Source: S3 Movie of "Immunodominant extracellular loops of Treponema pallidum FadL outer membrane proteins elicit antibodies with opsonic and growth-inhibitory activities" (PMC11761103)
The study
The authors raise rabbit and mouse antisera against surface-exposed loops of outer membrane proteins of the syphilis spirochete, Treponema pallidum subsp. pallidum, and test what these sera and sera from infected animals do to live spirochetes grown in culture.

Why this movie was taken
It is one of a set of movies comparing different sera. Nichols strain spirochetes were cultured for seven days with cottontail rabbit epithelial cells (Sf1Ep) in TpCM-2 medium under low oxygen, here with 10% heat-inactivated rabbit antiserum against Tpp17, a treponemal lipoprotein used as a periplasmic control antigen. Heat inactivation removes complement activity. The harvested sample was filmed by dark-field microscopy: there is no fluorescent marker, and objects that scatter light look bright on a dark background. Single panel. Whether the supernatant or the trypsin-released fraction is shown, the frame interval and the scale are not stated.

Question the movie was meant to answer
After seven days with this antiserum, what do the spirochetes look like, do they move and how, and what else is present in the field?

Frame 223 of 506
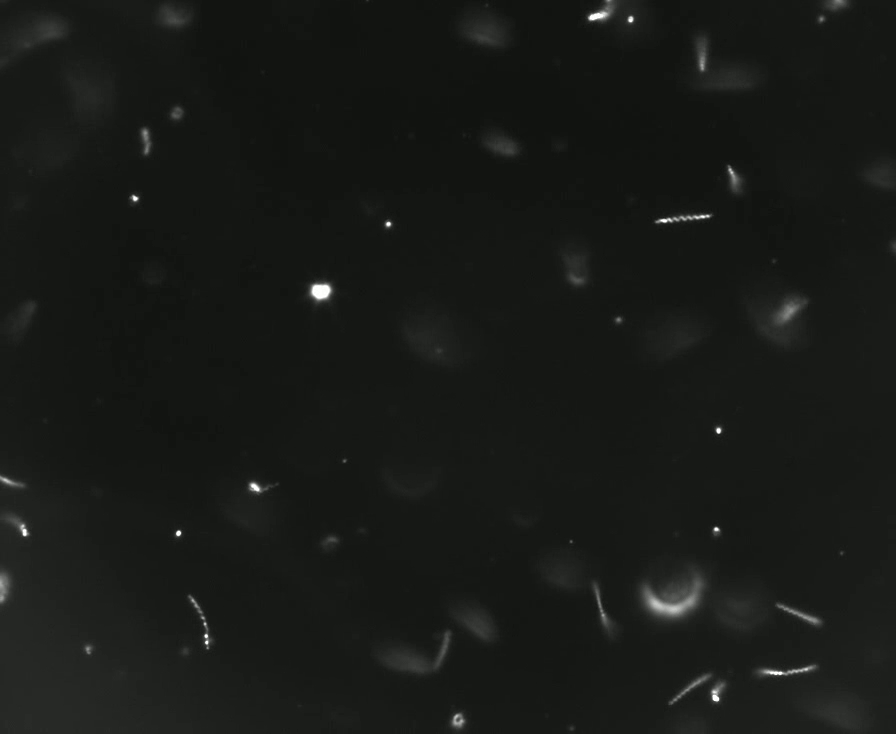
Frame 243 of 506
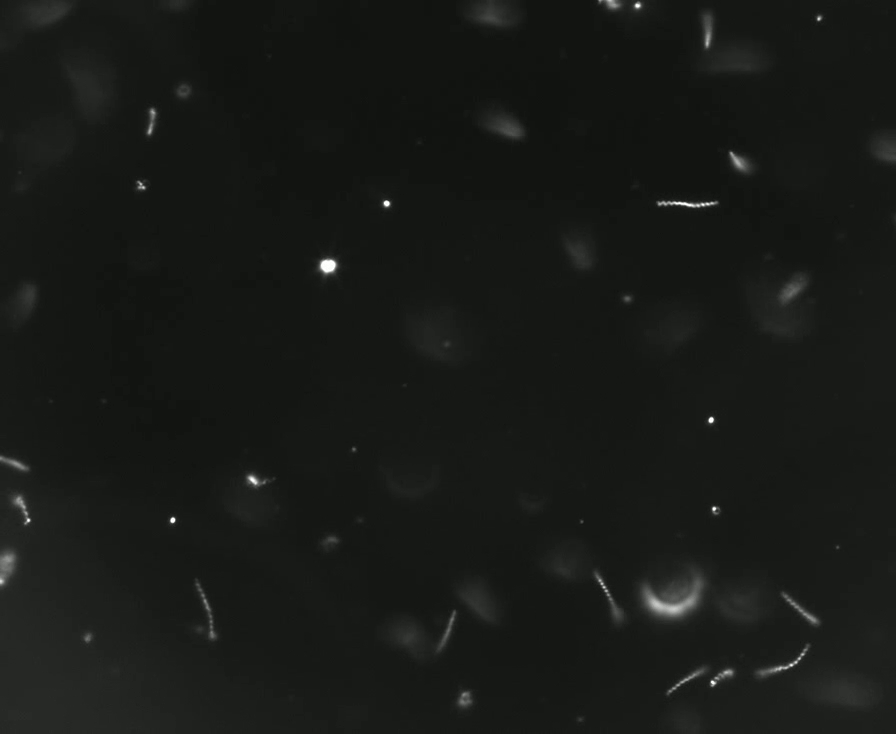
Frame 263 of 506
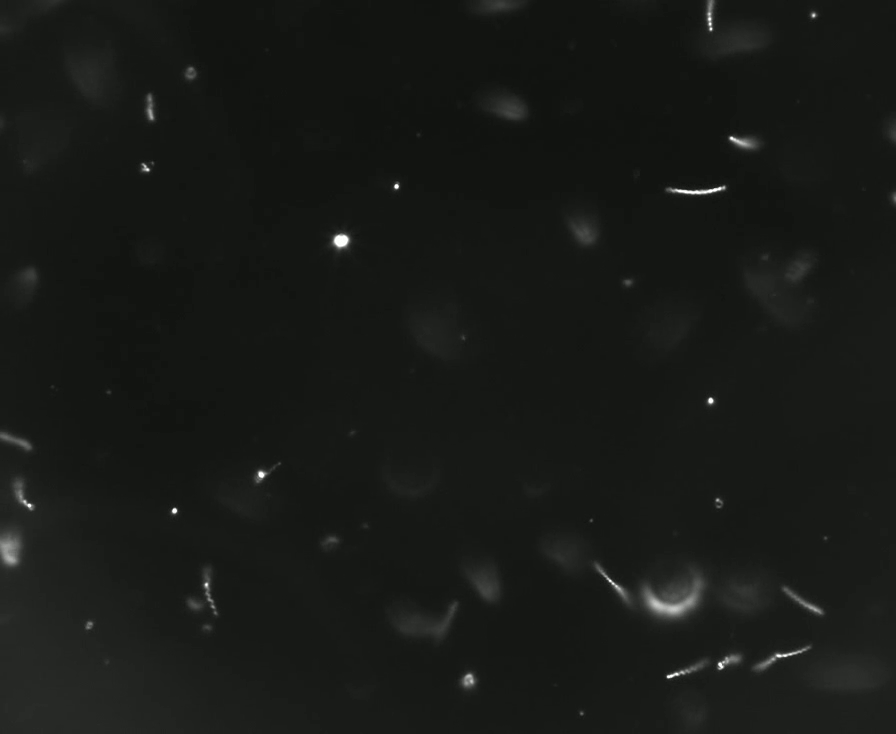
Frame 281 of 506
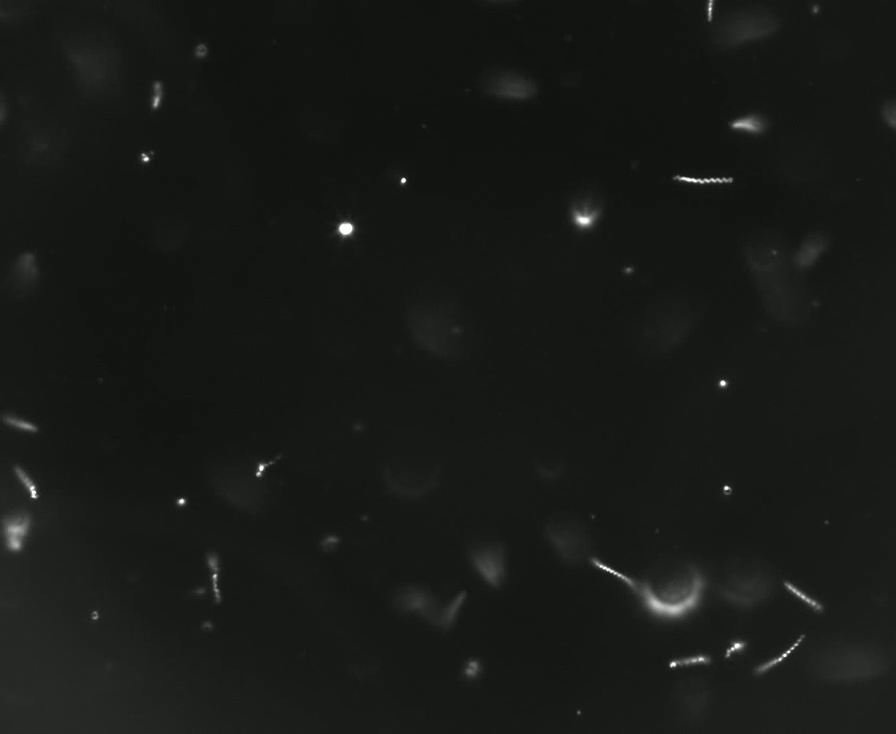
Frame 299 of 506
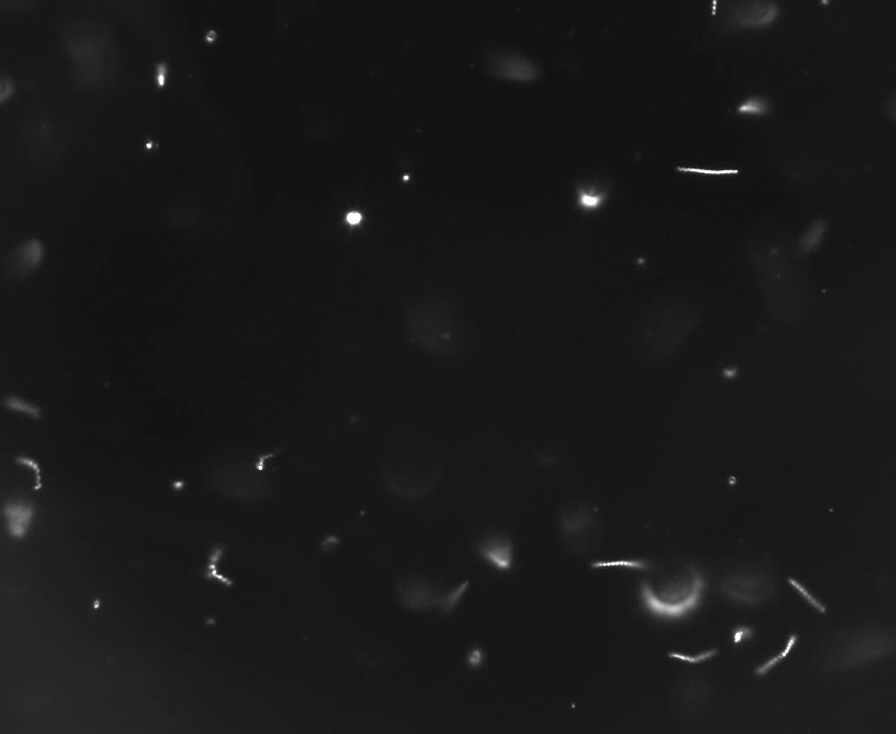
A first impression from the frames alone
One spirochete switches between distinct bending modes, including a clock-like reversal that slows and later becomes large alternating bends. Seen: the cell bends irregularly early on (one end, then held mid-body bends). It rocks with an arch about every 4 frames around frames 243-281 and about every 5-6 frames near 299. It folds into knots and a V around 349-385, then alternates between V and arch every 6-7 frames around 455-485. An S posture appears at about 476-483. Known: motors lie near both poles, and their relative rotation sets whether a spirochete swims or flexes. Inference: the sequence suggests switching between motor states, with the poles at times out of step. The slower beat near 299 was shallow, so slowing is not simply the cost of larger bends. Steady rolling of a bent cell explains a simple regular reversal but fits the S and the held bends poorly.

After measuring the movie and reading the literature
One syphilis spirochete reverses its roll between bending rhythms
One syphilis bacterium, filmed after a week in a control serum that the authors report as inactive, rocks and bends at several rhythms, and the fine corkscrew along its body shows that its roll slowed and turned the other way within a few frames at about the time the rhythm changed.

Three tests that would settle the mechanism cannot be run here: faster filming, three-dimensional imaging and a view of the motors. What follows concerns one cell and one closely examined reversal.

Syphilis spirochetes move by rotating flagella held between cell wall and outer membrane and anchored at both poles (established; review). The upper-right cell was followed through all 506 frames, and the first reader's description holds. It rocks every 4.3 frames at 243-281, then every 5.6 frames and more shallowly at 281-320. It folds into knots and a V around 345-375, and makes large bends every 6.6 frames at 455-486. The S posture is plain near 476-484, and bends stay on one side for 13-14 frames at 410-422 and 436-449.

A body-fixed marker was wanted, and the cell supplies one: a fine zigzag of 5.7 px pitch. This wave travels left at 225-279 and right at 283-320 (direction index +0.78, then -0.86). Apart from one poorly matched step, its movement per frame shrinks from 2 px to 0.5 px and then changes sign, and the wave is sharpest around the turn. That argues against a sampling alias. So the slower clock begins near a reversal of body roll, visible by eye in frames 276-291.

Is the bending only rolling of a fixed bent shape? In three epochs it may be, because fine wave and bend run at nearly equal rates (283-320, 455-486, 1-40). At 225-279 the rates differ (0.415 against 0.25 cycles per frame), unlike simulated rigid rolling, but this rate is near the sampling limit and the mismatch is only suggestive. Knots and the changing shape do require real bending. The direct test during held bends gave no direction.

Poles falling out of step is not supported: both halves share the main rate and reverse together. Motor switching is inferred from known biology.

Directed waves occurred in 6 of 8 normal-serum tracks and 5 of 5 anti-TP0751 tracks, but in 0 of 3 immune-serum tracks and 0 of 4 normal-mouse-serum tracks. A convincing reversal was found in 0 of 20 tracks from the other movies, so it is not shown to be common. The paper reports this antiserum as inactive, and nothing here ties the behaviour to it.

The paper describes motility only as kept or lost; Fig 6 plots counts and S2 Table attachment. Rolling, flexing and reversal are known in related spirochetes. A new, single-cell case of a known behaviour is the fair reading.

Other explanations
1. Rigid rolling of one fixed bent shape. For: matched rates in 283-320, 455-486 and 1-40. Against: knots, held bends, rate mismatch at 225-279. About 60% for 283-320 alone; <5% for the whole sequence.
2. Sampling alias: roll speeding past the Nyquist limit. For: a simulated 0.75 cycles/frame masquerades as -0.25; 0.415 is near the limit; frame rate and exposure are unknown. Against: steps shrink toward zero, and the fine wave is sharpest at the turn. About 6% for the reversal; about 30% for the 0.415 value.
3. Drift, flow or stage motion. Measurements are relative to the cell; blob and cell drift alike before and after. <3%.
4. Segmentation error or bend leaking into the fine wave. For: secondary peaks; R2 of bend on fine-wave phase varies 0.1-0.5 with body half; midline fails in the knots. Against: no leakage in simulation; reversal visible by eye. About 5% for the reversal, about 40% for the secondary peaks.
5. Antiserum effect. Against: the paper reports no effect of anti-Tpp17 on growth, motility or attachment; directed waves and bending occur with NRS and anti-TP0751. For: no convincing reversal in those movies (0 of 13 tracks). About 5%; not testable from one cell.

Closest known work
Nearest: PMC7225975 (opened in passages), review of spirochete motility. Same: body rolling or waves driven by periplasmic flagella at both ends; opposite motor rotation moves the cell, same-sense rotation leaves it unrotated or twisted; synchronised motor reversal changes direction; in Leptospira the ends gyrate opposite to the body, and cells may keep rotating during pauses. Differs: those passages rest mainly on Borrelia and Leptospira. Left as new: a frame-by-frame roll reversal in 1 T. pallidum cell.
PMC12413778 (opened in passages), phase-contrast video of lesion T. pallidum: vigorous rotation, forward movement, later loss of motility; no rate or reversal in the passages read.
PMC11708019 (opened in passages), GFP T. pallidum: motility used as a viability readout.
PMC6020297 (abstract only): motility as viability in culture.
PMC12808356 (abstract only): follow-up on loop antibodies.
Classical T. pallidum motility papers outside the open collection were not searchable.

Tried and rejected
Tests the claim needs but that could not be run: faster filming, a stated frame rate, three-dimensional imaging and direct view of the motors. Tests that came out against or empty: regression of bend on fine-wave phase, R2 0.1-0.5 depending on body half; fine-wave roll through held bends (402-423, 438-453), no direction (p 0.10-0.67); separate roll rates for the two halves, seen in single-peak spectra but rejected because both halves share the main peak; arm-wise direction at 378-400, none. Bend rhythm in 223-243, 300-320 and 290-310 alone is not significant. Midline fails in the knots and end labels may flip there, so roll sense after frame 345 is not compared with that before. SVD at 455-486 shows rotating, non-planar curvature but cannot separate a travelling bend from a rolling three-dimensional shape. The NRS reversal flag was not verified.

